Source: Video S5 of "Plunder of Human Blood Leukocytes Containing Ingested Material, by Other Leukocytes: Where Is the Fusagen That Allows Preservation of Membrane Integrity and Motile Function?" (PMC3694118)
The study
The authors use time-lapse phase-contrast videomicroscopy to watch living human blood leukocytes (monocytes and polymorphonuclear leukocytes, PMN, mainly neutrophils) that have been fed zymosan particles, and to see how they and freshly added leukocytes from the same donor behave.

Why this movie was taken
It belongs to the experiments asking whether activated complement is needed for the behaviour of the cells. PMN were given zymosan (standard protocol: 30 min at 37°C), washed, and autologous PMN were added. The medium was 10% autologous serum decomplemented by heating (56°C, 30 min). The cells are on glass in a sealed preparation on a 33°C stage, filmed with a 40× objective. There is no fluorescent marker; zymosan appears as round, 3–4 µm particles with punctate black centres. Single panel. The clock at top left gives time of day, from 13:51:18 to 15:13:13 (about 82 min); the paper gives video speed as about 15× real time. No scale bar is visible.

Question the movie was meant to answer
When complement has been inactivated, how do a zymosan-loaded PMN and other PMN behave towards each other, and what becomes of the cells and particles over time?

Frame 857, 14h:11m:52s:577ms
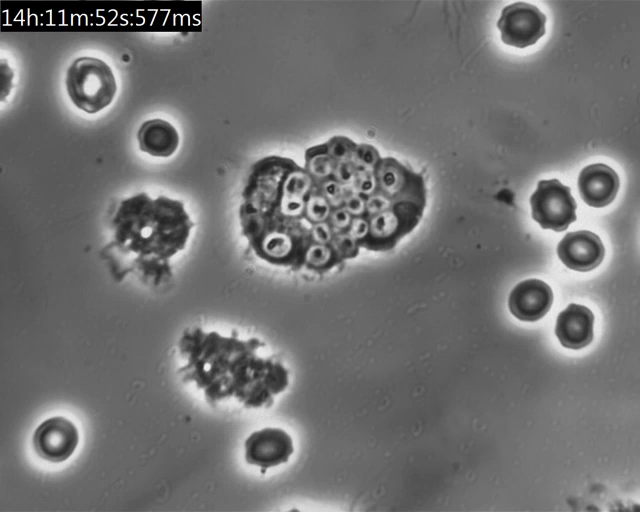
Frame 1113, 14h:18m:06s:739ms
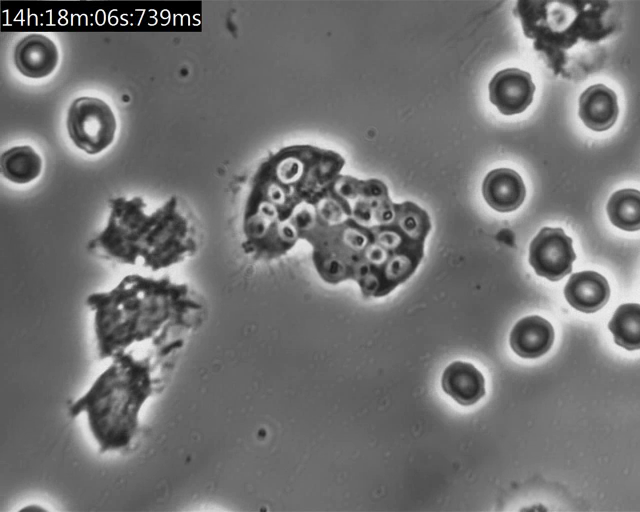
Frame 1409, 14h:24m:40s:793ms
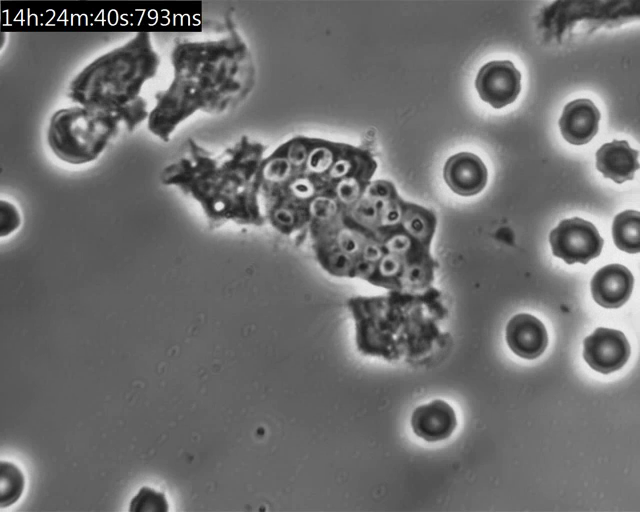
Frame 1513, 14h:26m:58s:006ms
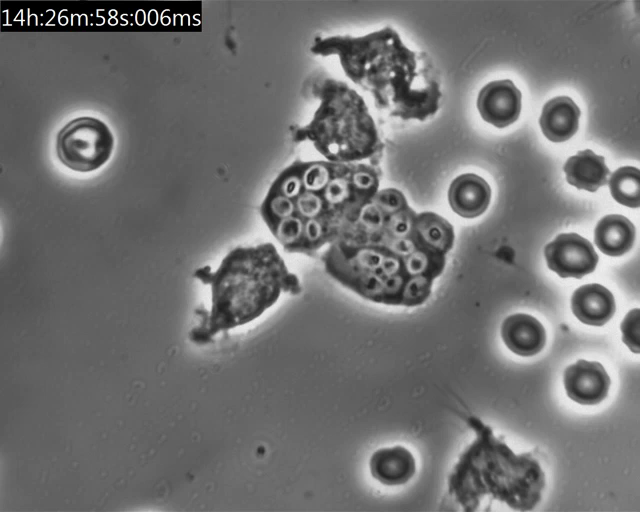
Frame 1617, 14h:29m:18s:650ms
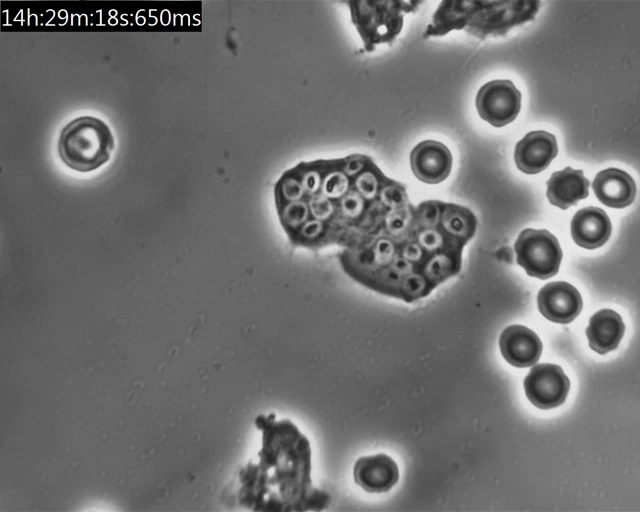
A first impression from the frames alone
Living neutrophils share zymosan cargo step by step through a joined region. In the frames, the newcomer starts with no visible zymosan. It shows one clear particle at 14:11, about eight at 14:26 and about eleven when the bridge parts near 14:33:40. Three recognizable particles cross one after another between 14:27 and 14:31, and none is seen free in the medium. Both cells survive another 40 min without visible bursting. In other work, neutrophils are known to hand phagosomes to macrophages by tethered transfer. Here both partners appear to be neutrophils and the serum was heated. The mechanism is inferred only: phagosome transfer, trogocytosis-like engulfment, and temporary cytoplasmic continuity all fit.

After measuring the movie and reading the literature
A neutrophil takes eleven particles from another neutrophil
In one filmed pair, a human neutrophil takes roughly eleven yeast-wall particles out of an overloaded neighbour over about half an hour; the two then separate and both keep changing shape, which is the very event the paper reports in Figure 5.

What cannot be tested comes first: unlabelled phase contrast does not show membranes, so how the particles cross is not decided, and my attempt to trace two late-crossing particles back to their origin failed.

What is seen, in one pair of cells, is clear. A neutrophil crammed with yeast-wall particles is approached by a second that carries none we can see at frame 491. The second cell spreads along the donor's edge and stays attached for about half an hour. The first particle sits separately inside its outline by frames 813-848, eight or nine are there at frame 1513, and eleven or twelve when a gap opens at frames 1807-1835. The donor falls from over twenty to about twelve. Two particles followed between frames 1513 and 1786 moved about 40 pixels away from a donor landmark while donor and recipient landmarks came closer; a particle that stayed with the donor remained near. Sliding over a donor whose particles stay put is therefore very unlikely. Both cells go on changing shape after parting, although the donor flattens and hardly travels.

The mechanism is inferred. The early steps resemble engulfment: the recipient covers bulging rim particles, their surround brightens slightly, two or three share one bright crescent, and this becomes single rings while bright slits open on the donor side. A phase halo could explain part of this, and some of these particles may have been on the donor's surface. Later, at frames 1443-1700, no edge is visible between the cells and the joint is granular, which fits a cytoplasmic bridge equally well. 'Joined region' is fair as a description, not as a mechanism.

Particle transfer is visible in three of the four other movies, but between neutrophils only in Video S4, with far fewer particles (Figure 4). A transfer of eleven is a single case. The paper calls it exceptional and reports that seven of ten such experiments in heated serum were negative.

The finding is the paper's own. Figure 5 is made from this event: 24 zymosan, 11 removed, both cells motile. Figure 6 draws the two cells briefly becoming one, as a hypothesis. Related transfers are known from neutrophil to macrophage and between macrophages. What the paper leaves out is the bright shared crescent, a hint from one event that would need membrane and cytosol labels before it is more than a note.

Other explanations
1. Temporary cytoplasmic continuity: for, no optical edge at frames 1443-1700 and granules in the joint; against, early bright crescent and slits, and the donor staying smooth afterwards (the texture map of a check is only qualitative). About 25%.
2. Uptake of particles stuck to the donor surface, never inside: for, the first-taken particles bulge from the rim at frames 1-519; against, the number taken (about eleven) exceeds the few seen at that edge. Whether X1 and X2 began deep in the donor is untested, since back-tracking failed. For some particles about 30%, for all about 8%.
3. Sliding over or under a donor whose particles stay put: against, the particles leave with the recipient, a clear gap opens, and two tracked particles move relative to the donor landmark. About 2%.
4. Donor death and scavenging: for, the donor becomes flatter and greyer; against, it keeps changing shape for 40 min. About 3%.

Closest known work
Nearest: PMC3694118 (source, read in full): same event, count, survival and proposed brief fusion. Left as new: only the undescribed bright crescent, in one event.
PMC6746390 (passages opened): living neutrophils pass conidia and zymosan to macrophages by tether; recipient differs, and its neutrophil-to-neutrophil transfers were by drop-off and re-uptake.
PMC1976318 (passages opened): macrophage-to-macrophage transfer of Cryptococcus, described with membrane fusion; other cells, live yeast.
PMC4786427 (passages opened): trogocytosis-linked transfer of bacteria, and beads, between live macrophages.
PMC6499538 (abstract only): transferred Francisella in double-membrane vesicles partly from the donor plasma membrane. PMC12043706 (abstract only): merocytophagy.

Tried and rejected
- Drift by template matching on debris: missed the spot; dropped.
- Texture map for granule mixing: dominated by particle rings; qualitative only.
- Track positions at frame 1835: lost after the field jump.
- Backward tracking to find the origin of X1 and X2: three of five tracks wrong, so my earlier statement that later particles came from deep in the donor is withdrawn.
- Searches for later neutrophil-to-neutrophil reports found no attached-cell transfer outside the source paper; this covers open papers' titles and abstracts only.

